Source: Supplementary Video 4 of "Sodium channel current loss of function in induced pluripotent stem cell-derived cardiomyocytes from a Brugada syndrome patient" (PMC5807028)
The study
The authors reprogrammed skin fibroblasts from a 69-year-old man with Brugada syndrome, who carries a heterozygous SCN5A mutation (c.1100G>A, Nav1.5 p.R367H), and from healthy controls. They differentiated the iPS cells into cardiomyocytes and compared their sodium currents.

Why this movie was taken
It documents the culture from patient iPS cell line 1 made with the monolayer protocol (CHIR99021, then IWP2 with heparin, then insulin), before cells are separated for recording. A companion movie shows a control sheet. This is a single-panel view that looks like transmitted light; no fluorescent marker is described, and the orange tint is not a reporter. Overlaid text naming the sample appears in some frames and is not part of the specimen. Day of differentiation, frame interval, magnification and scale are not given.

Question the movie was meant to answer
Does the patient-derived cell sheet show spontaneous movement, and if so, where in the field and with what timing?

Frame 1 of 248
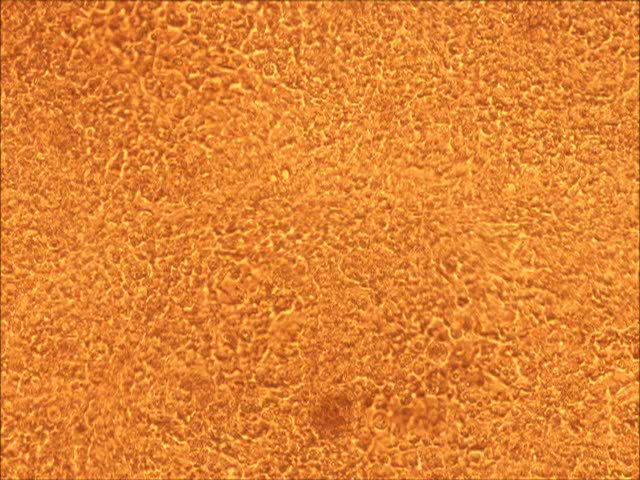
The patient's iPS cells have grown into a continuous, crowded sheet after a differentiation scheme that first activates Wnt signalling to make mesoderm, then blocks it to favour cardiac fate. Refractile cell borders run through the whole field with no bare gaps. Thicker, darker patches probably mark places where cells pile up, and scattered round profiles are probably loosely attached or dying cells, or vesicles. Without a marker, cardiomyocytes cannot be told from non-cardiac cells here.

In other iPS-derived cardiomyocytes, weak inward-rectifier potassium current leaves the resting membrane unstable, so pacemaker current and calcium cycling can trigger action potentials. Nav1.5 speeds the upstroke, L-type channels admit calcium, the sarcoplasmic reticulum releases more, and the myofilaments shorten; gap junctions pass excitation to neighbours. R367H lies in the channel's pore region and abolishes sodium current in expression systems, but this patient keeps one normal allele, and calcium current can also drive beating.

The movie therefore asks whether this sheet contracts spontaneously, where, and how synchronously; it cannot measure sodium current itself. One frame gives a resting or contracted shape without distinguishing them, so beating is still undetermined, and this frame serves as the reference for later displacement.

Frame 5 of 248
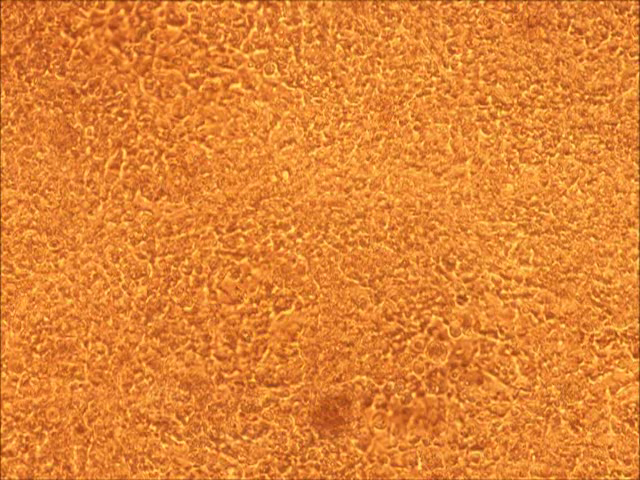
The sheet has moved here, most visibly in the right-central region. The dark pit there jumps about 2 pixels (in a field 640 pixels wide) toward the upper left in a single step at frame 5. At the same moment cell borders that ran together as fine streaks become separate and granular. Cells elsewhere also shift, mostly by less than a pixel and in different directions, while the paired bright bodies near the centre barely move. The sheet has therefore changed shape locally, and the dish has not simply slid.

The streaks are probably cells caught moving while the camera exposed frame 1, and the sharp borders are the same cells nearly still. In a cardiomyocyte sheet a quick, patterned shift like this suggests myofilaments shortening, or the elastic return after they let go. One step cannot say which, and some cells may simply be pulled by their neighbours. Texture changes from compression could add sharpness but would not displace the pit.

Frame 1 is therefore a poor resting reference. Repeated displacement and return of the same borders would establish beating; rhythm and spread cannot be judged yet.

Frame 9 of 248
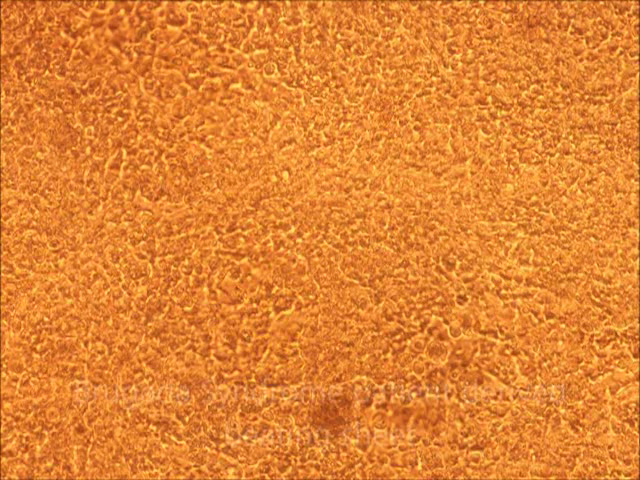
Nothing new about the sheet's mechanics can be read here, because frames 5 to 9 repeat one held image while the caption fades in. The cell borders, the dark pit in the right-central region and the paired bright bodies keep identical positions. The stillness belongs to the recording, and the cells may have moved between camera images. The faint caption appears to call this a beating sheet, but that is the authors' description.

The held image does show the right-central borders sharp and granular, so these cells were nearly still when it was taken. If they beat, this is probably the pause between contractions or the top of a stroke. In other iPS-derived cardiomyocytes, calcium returns to the sarcoplasmic reticulum or leaves the cell during the pause, the myofilaments relax, and the membrane drifts toward threshold, which moves nothing visible.

This sharp image is a steadier reference than the streaked frame 1.

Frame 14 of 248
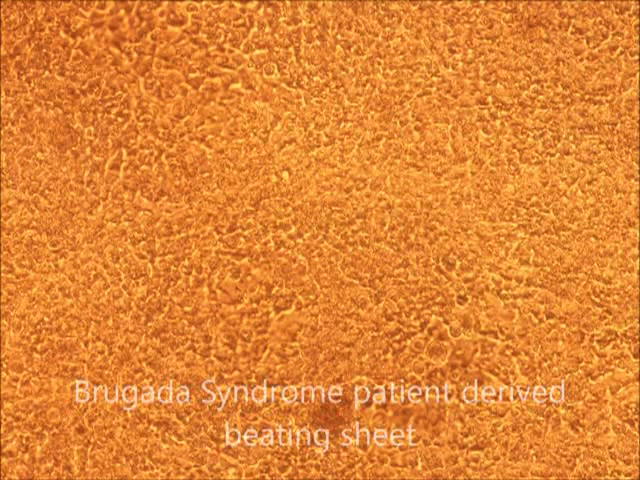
The sheet is probably at rest between movements. A refreshed image appears at frame 10 and almost matches the one before it, with cells shifted by less than half a pixel. The dark pit, the ring-shaped profiles and the curved border left of the lower centre all hold their positions. The caption is now legible as "beating sheet", which is the authors' description and adds no movement of its own.

The fresh image makes a pause more likely than it was at frame 9, although images arrive only about every five frames and a refresh of the held picture could look similar. If this is diastole, the myofilaments are relaxed and the anchored sheet has recoiled to the shape set by its junctions and matrix attachments.

The earlier jump of the pit remains the only clear displacement, and it has not yet been repeated. The cells' electrical state, including any contribution from Nav1.5, cannot be inferred from a motionless sheet.

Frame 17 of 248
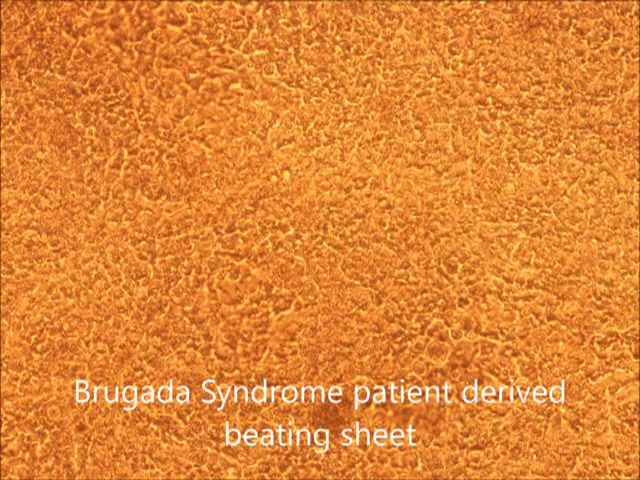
The whole sheet moves in one step at frame 15, and this is probably a contraction. The largest shift is in the right-central region, where the dark pit jumps about 3 pixels toward the lower right. Cells near the upper left and at the upper right edge move 1 to 2 pixels, and the curved border left of the lower centre moves about 1 pixel the opposite way from its neighbours on the right. The ring-shaped profiles and paired central bodies scarcely move, so different parts of the sheet are pulled in different directions and nothing has slid as a block.

The step carries the right-central cells back past the position they had in frame 1. The displacement seen there has therefore recurred, as expected when calcium triggers myofilament force again and again. Crawling is usually far slower and would not reverse.

Cells that move most need not be the strongest contractors; they may be soft or loosely attached and drawn along by neighbours. The images are too sparse to show where the movement began.

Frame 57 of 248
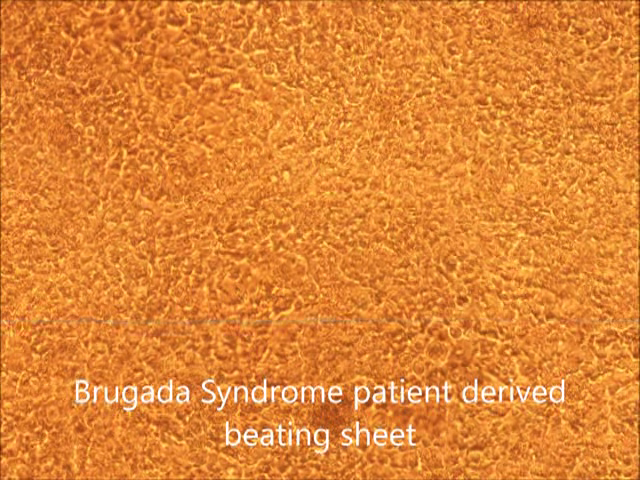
The patient's sheet is beating, and by frame 57 it is relaxing from its latest beat. After the stroke at frame 15 the cells return in stages to their resting shape by frame 25. They are displaced again at frame 30, return slowly, and are displaced once more at frame 50. The dark pit moves about 3 pixels each time along the same line, and at frame 57 it is most of the way home. The resting images before and after a beat match to about a tenth of a pixel.

The outward stroke is complete within one camera image while the return usually takes two or more. That asymmetry fits rapid calcium release and shortening, followed by slower calcium clearance and elastic recoil. The displaced state is therefore probably the contracted one.

Cells outside the right-central patch move on the same beats, including a shift of nearly a pixel in the curved border left of the lower centre. Small motion there could mean balanced pulls from contracting neighbours, firm attachment or passive cells. The straight line across the field is a recording artefact, not an excitation wave.

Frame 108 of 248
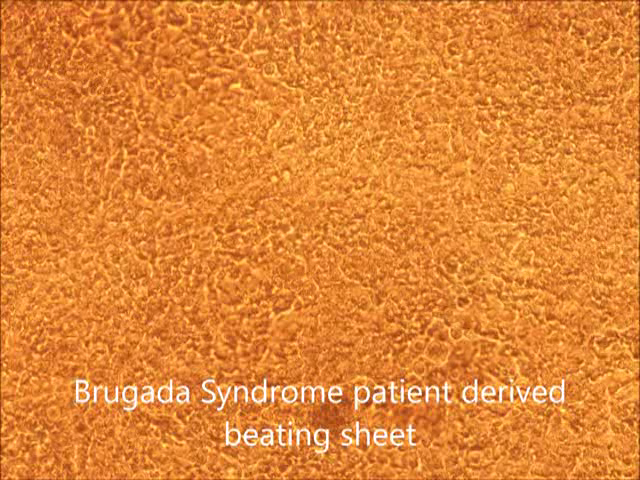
The sheet contracts rhythmically, with new strokes at frames 66, 83 and 99, so the beat interval is about 16 to 17 frames. On each stroke the right-central pit moves about 3.5 pixels toward the lower right, then comes back; frame 108 catches the relaxation about two-thirds displaced. The returns around frames 77 and 93 bring cells back to the same places, so contacts and attachments hold the load and recoil elastically.

The beats are shared by the whole field. The upper left, upper right and lower left all move with the right-central patch, only by smaller amounts. Gap-junction coupling of excitation would explain such shared timing, though passive cells would also be dragged along on each beat. During relaxation the upper-left cells are still partly displaced when those toward the upper right are nearly back, so release is not perfectly simultaneous.

This regularity requires the membrane to re-excite itself and calcium to cycle on every beat, so the patient's culture sustains automaticity. It does not show how much Nav1.5 contributes, because calcium current could carry the upstroke. Camera images come about every five frames, so beat-to-beat variation cannot be judged finely.

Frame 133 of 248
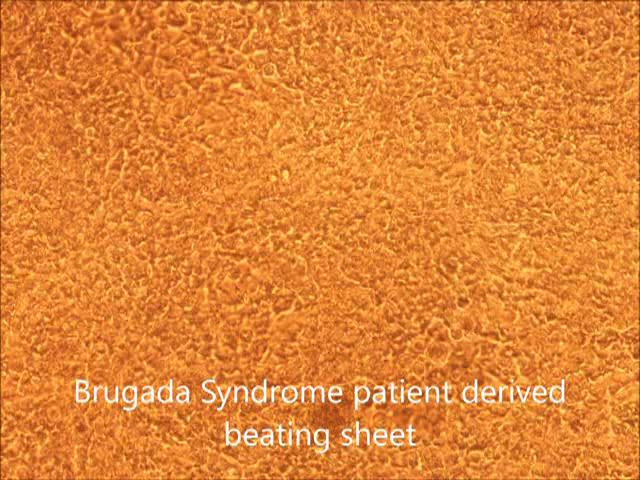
The sheet keeps its rhythm, and frame 133 is the first image of a new contraction. The beat at frame 108 ends with a return to rest at frame 109. The next stroke begins at frame 115, holds displaced through about frame 126, and the cells rest from 127 until the whole field shifts again at 133. The dark pit is then nearly 3 pixels from its resting place. Successive strokes at 99, 115 and 133 keep the interval near 16 to 18 frames.

The borders between the pit and the oblique bright border blur into streaks while the sheet is displaced and regain their grain at rest. The streaks are probably motion smear from cells caught mid-stroke, so their shared orientation need only reflect a shared direction of pull.

Cells across the field move on the same beat, which fits excitation shared through gap junctions. A few strong contractors dragging passive neighbours through adherens junctions would also move the sheet together. Nothing here locates the pacemaker or reveals how much sodium current remains.

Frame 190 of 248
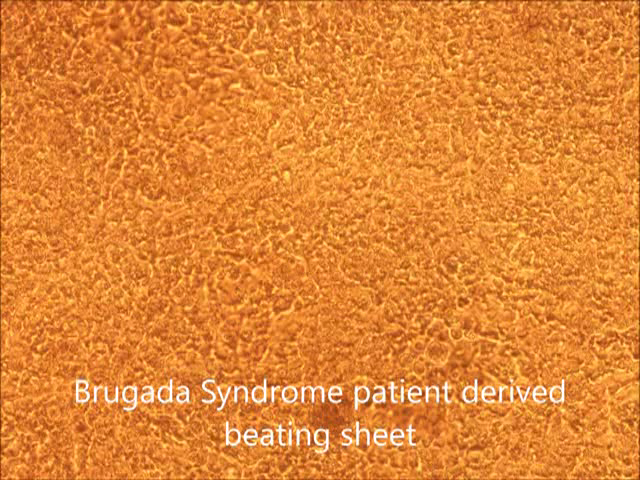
The patient's sheet completes three more beats, with strokes at frames 149, 164 and 181, and at frame 190 it is still displaced as it begins to relax. Between strokes the cells return to the same resting shape, at about frames 143 to 148, 159 to 163 and 176 to 180. The pit is deep and sharp at rest, and it shifts and pales on each stroke. Its paleness near frame 175 is the late relaxation of one beat, and the change at frame 181 is the start of the next.

The intervals of 15 to 17 frames match the earlier ones, so the rhythm has neither slowed nor run down. The stroke still carries the right-central pit about 3 to 3.5 pixels, so its visible size has not faded.

Returning to the same shape after many beats, with no gap or detachment, fits elastic recoil of intact adherens junctions and matrix attachments once calcium falls. Upper-left cells again lag those toward the upper right during release, a delay that repeats from beat to beat. Steady beating confirms working excitation and contraction together, with the sodium or calcium basis of the upstroke unresolved.

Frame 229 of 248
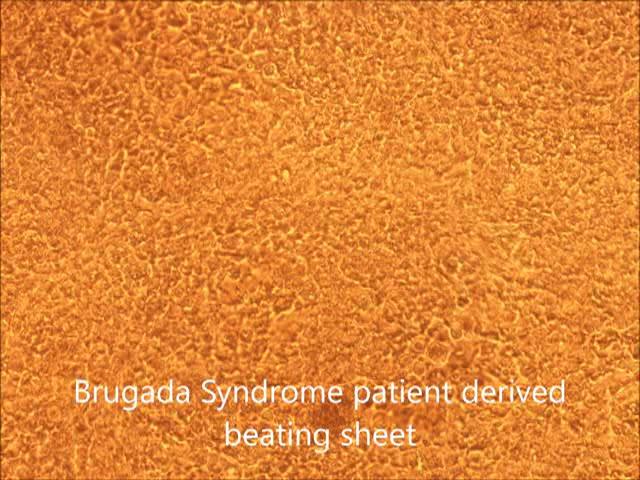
The sheet is still beating late in the movie, and frame 229 catches the start of another stroke. The cells relax at frame 191, contract at 196 and 212 with rest at 206 to 211 and 222 to 227, and contract again at 228. The intervals of about 16 frames are unchanged, so automaticity has not run down.

The first image of each of these strokes shows the cells only partly displaced, and the borders near the oblique bright border fan into fine streaks, as they do at frame 229. The next image after 196 and 212 shows them farther along and sharper. The streaks are probably motion smear during rapid shortening, the same look the cells had in frame 1, so the movie probably opened during a stroke.

In these early-stroke images the cells toward the right are slightly ahead of those at the upper left. Taken with the later release at the upper left, this suggests that activity reaches that side a little later, or that its cells are pulled passively with a delay. The displacement measures neither force nor Nav1.5 current.

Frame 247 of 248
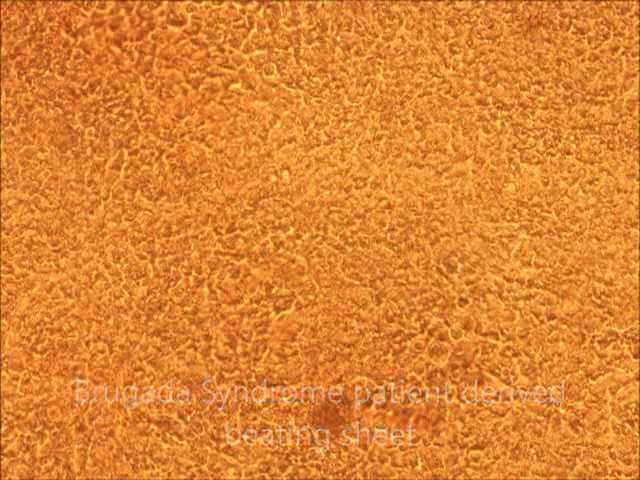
The patient's sheet finishes one beat, rests briefly and begins another as the movie ends. The stroke that began at frame 228 deepens at 233, when the right-central cells are about 3 pixels from rest, and holds until 240. All regions return to rest at 241, and at frame 246 the cells jump again, so frame 247 shows a new contraction under the fading caption. The sharper borders at 232 to 240 reflect a slower phase of the same stroke.

The last two strokes are about 18 frames apart, close to the 15 to 17 frames usual in this culture. The resting shape at 241 to 245 matches that of much earlier pauses to a fraction of a pixel, so junctions and attachments have recoiled without visible fatigue or remodelling.

Overall, the patient's sheet beats spontaneously and regularly over the whole field, with the largest displacement in the right-central patch. That fits cells that excite themselves despite the SCN5A mutation, but showing reduced sodium current requires electrical recording from separated cells.

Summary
The patient's iPS cells form a confluent sheet that beats spontaneously and regularly without being remodelled. In other iPS-derived cardiomyocytes, too little inward-rectifier current leaves the resting membrane unstable and action potentials arise spontaneously [PMC6990378]; calcium then drives myofilament shortening, and gap junctions spread excitation.

The movie probably opens during a stroke. New strokes then begin at about frames 15, 30, 50, 66, 83, 99, 115, 133, 149, 164, 181, 196, 212, 228 and 246, the last still in progress at the end. Each one carries the right-central cells about 2.3 to 3.6 pixels, at most about 0.5% of the field's width, and most of the field about 1 pixel. The cells then return to the same resting shape, matching to a fraction of a pixel from frame 14 to frame 245, so junctions and matrix attachments recoil elastically.

The recording refreshes only about every five frames and repeats images in between. That produces the blocks in the kymograph and the stillness of frames 5 to 9. The alternating contrast at the upper right edge is the same beat.

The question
Yes, the sheet moves spontaneously. Movement involves the whole field and is largest in the right-central region; the ring-shaped profiles and paired central bodies move least, and the curved border moves about 1 pixel.

The strokes recur on average every 16.5 frames, with intervals of 15 to 20 that sparse sampling could explain. The outward stroke is usually complete in one camera image and the return takes two or more, so the displaced state is probably contraction and the slower return relaxation. No rate in seconds can be given without a frame interval.

All regions share the rhythm, with a small repeated delay: cells toward the upper right lead slightly on the stroke and return earlier, while the upper left lags. This could be spread of excitation or mechanical delay, and it does not locate a pacemaker. The companion control sheet also beats, about every 21 frames, with similar displacement. One culture of each cannot show an effect of the mutation, and sodium current is not measured.

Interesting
First, the most mobile cells may not be the strongest contractors. During the stroke the right-central area expands by roughly 5%, while areas at the upper centre and left of the lower centre shrink by about 3%. If the displaced state is contraction, the right-central cells are probably stretched by their neighbours. Confidence is moderate for the pattern, lower for the cause. Calcium imaging with traction-force measurement, then troponin staining, would separate soft or passive cells from active ones.

Second, the upper left lags the upper right in nearly every mid-stroke image. Confidence in the delay is moderate, but its cause is a guess. In patient cells with a different loss-of-function SCN5A mutation, monolayers beat at control-like rates but conducted more slowly [PMC7642519], so conduction may be more informative than rate here. Optical mapping at a known, fast frame rate in patient, control and gene-corrected sheets would test this.

Third, the fine streaks around the right-central cells (frames 1 and 229) appear in images caught mid-stroke. They are probably motion smear, and so say little about myofibril alignment. Faster imaging and α-actinin staining would settle it; sodium- or calcium-channel block would show which current carries the beat.

